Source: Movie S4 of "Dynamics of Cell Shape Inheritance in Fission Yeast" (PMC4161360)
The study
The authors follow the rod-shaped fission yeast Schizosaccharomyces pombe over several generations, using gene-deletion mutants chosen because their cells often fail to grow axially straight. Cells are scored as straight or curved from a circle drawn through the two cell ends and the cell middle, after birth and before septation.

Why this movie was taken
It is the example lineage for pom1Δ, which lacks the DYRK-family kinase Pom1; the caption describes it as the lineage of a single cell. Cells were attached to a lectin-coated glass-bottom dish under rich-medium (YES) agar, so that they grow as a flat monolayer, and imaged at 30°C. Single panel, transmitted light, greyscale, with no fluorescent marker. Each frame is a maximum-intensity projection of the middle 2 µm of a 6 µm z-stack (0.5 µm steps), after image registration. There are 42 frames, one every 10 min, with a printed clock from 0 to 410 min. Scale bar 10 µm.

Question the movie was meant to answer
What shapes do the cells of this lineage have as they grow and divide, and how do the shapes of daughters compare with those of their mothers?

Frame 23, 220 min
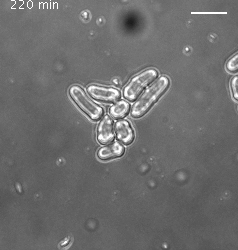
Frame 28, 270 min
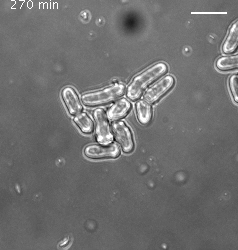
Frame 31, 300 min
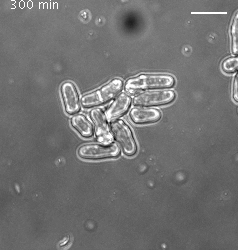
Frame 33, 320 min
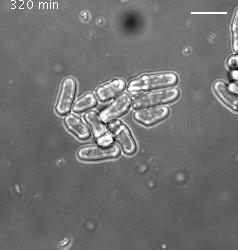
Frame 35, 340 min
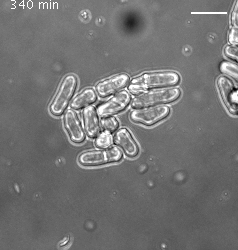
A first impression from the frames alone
A broad, hatched septum zone precedes the angular daughter, suggesting an oblique division plane. Seen: at 260 min the septum region of the longest cell is not one thin line like most others but a broad, multi-line zone. The short daughter then has a lopsided septation end, with a corner under 2 µm from the tip at 300 min, and grows off-axis to become the angular cell by 320 min. The neighbouring sister of this mother also shows a broad, multi-line band from about 300 min. Established: pom1Δ mutants can have misangled as well as misplaced septa, and an oblique septum seen through a 2 µm maximum projection would look wide. Inference: septum tilt may write an asymmetric new end that redirects later growth, so a straight mother makes a bent daughter through division geometry rather than through an error during interphase growth.

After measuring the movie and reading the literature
Angular yeast cell bends at its birth scar
One stubby yeast cell, born where the dividing wall looked broad and many-lined, grew almost only from its newborn end and at an angle, which gave it a sharp corner; the many-lined look does not by itself show a tilted wall, and the paper already proposes that tilted walls bend cells of this mutant.

Whether a tilted septum caused this bend could not be tested: that needs the septum in three dimensions, and this movie is a projection. What can be said concerns one angular cell from one division.

The first reader saw something real. At 260 min the long pom1Δ cell is crossed by a zone about 3 µm wide, with a strong line, a dark gap and a hatched band, while 9 of 9 other septa measured before frame 36 show one line. But the look does not identify an oblique wall. Over the whole movie 6 of 15 other septa are multi-line, two three-line ones are perpendicular in the plane, and one septum gained a second line in ten minutes without changing tilt. These controls come from later frames with different contrast, so tilt in depth is not excluded. My automated width measure failed to single out frame 27. The in-plane tilt, 7-15 degrees, is near the error. The neighbour's persistent band overlaps out-of-plane material and is not a second example.

The daughter's growth is clearer. It swings round to lie along its sister. The corner at its newborn end moves from 2.0 to 7.8 µm from the new tip between 280 and 370 min, while staying 7.0-7.6 µm from the old tip after the first frame. So it grew almost only from the septum-derived end, at an angle to the old rod, and the corner marks the scar edge. The outline bend is 55 degrees when first fitted, at 310 min, and relaxes to 39.

For septum tilt: the direction fits, and one other tilted septum gave a mild bend the same way. Against: the tilt is smaller than the estimated 20-27 degree bend, the newborn end looks almost square, the sister is nearly straight, another septum gave roughly straight daughters, and two multi-line septa gave no angular daughter in the 40-50 min they could be followed. The bend also becomes measurable just as the cell is pushed among its neighbours. I give tilt 45% as a contributor and 12% as sole cause. In 3 of 3 other movies sampled by eye, including wild type, I found no similar corner, but none is pom1Δ.

The idea is in the source paper, which names pom1Δ as the likely case, with 23.2% oblique septa, and pictures the route in mal3Δ, Fig. 2E. What remains is an undescribed example compatible with that proposal, its cause unproven.

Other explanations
On the hatching:
1. Optical: fringes and merged z-slices of a late, splitting septum, no real tilt. For: three-line septa perpendicular in the plane (40a, 42a); a septum going from one line to two without a change of tilt (36 to 37); separation within 10 min of frame 27. Against: those controls come from a later contrast regime, and 9 of 9 earlier septa are single-line. About 55%.
2. Septum tilted in depth, so slices 0.5 µm apart project as parallel lines. For: discrete, roughly parallel lines. Against: cannot be separated from 1 without the z-stack. About 30%.
3. Cell motion during the stack. For: the daughter swings strongly by the next frame. Against: outer outlines are not doubled. About 10%.
On the bend:
4. Crowding: the new end faces a neighbour and the cell lies along its sister. For: the straight side is the contact side; the cell is displaced and turned during frames 31-33, just when the bend becomes measurable. Against: no force or contact measurement; the bend relaxes slowly afterwards while still in contact. About 40% as main cause.
5. Polarity error in pom1Δ independent of the septum. For: pom1Δ is a curved mutant. Against: the bend is largest at the first fitted frame and does not build up. About 25% as main cause.
These overlap with septum tilt as a contributor.

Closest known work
PMC4161360 (source, opened) is nearest: same mechanism proposed for pom1Δ and pictured in mal3Δ. What is left: one undescribed pom1Δ time-lapse example of off-axis new-end growth with the corner at the scar; the tilt-to-bend relation is untested there (in what I read) and here. PMC3475658 (opened, keyword passages): birth scars used to trace which end grows, and a cytokinesis defect (fic1Δ) blocking new-end growth; not growth direction after a tilted septum. PMC5863765 (opened, keyword passages): division-ring placement without Mid1/Tea1; no daughter bending in those passages. PMC11326927 and PMC9904764 (not opened; search abstracts only): Bgs1 with growth polarity; Pom1 with ring position. The original pom1 report behind the source's percentages did not turn up in the open search.

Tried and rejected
Registration drift and codec blocks found unlikely. Hatching as a marker of obliqueness rejected: 6 of 15 other septa are multi-line, including two perpendicular three-line ones. Automated zone width rejected as a measure: it ranked other septa above or around frame 27. Tilt-bend correlation abandoned: about 10 degrees of axis error and one lineage. Neighbour's persistent band rejected as a second example: overlap with out-of-plane material. Old-end growth as the origin of the corner rejected: old-tip distance constant from frame 30.

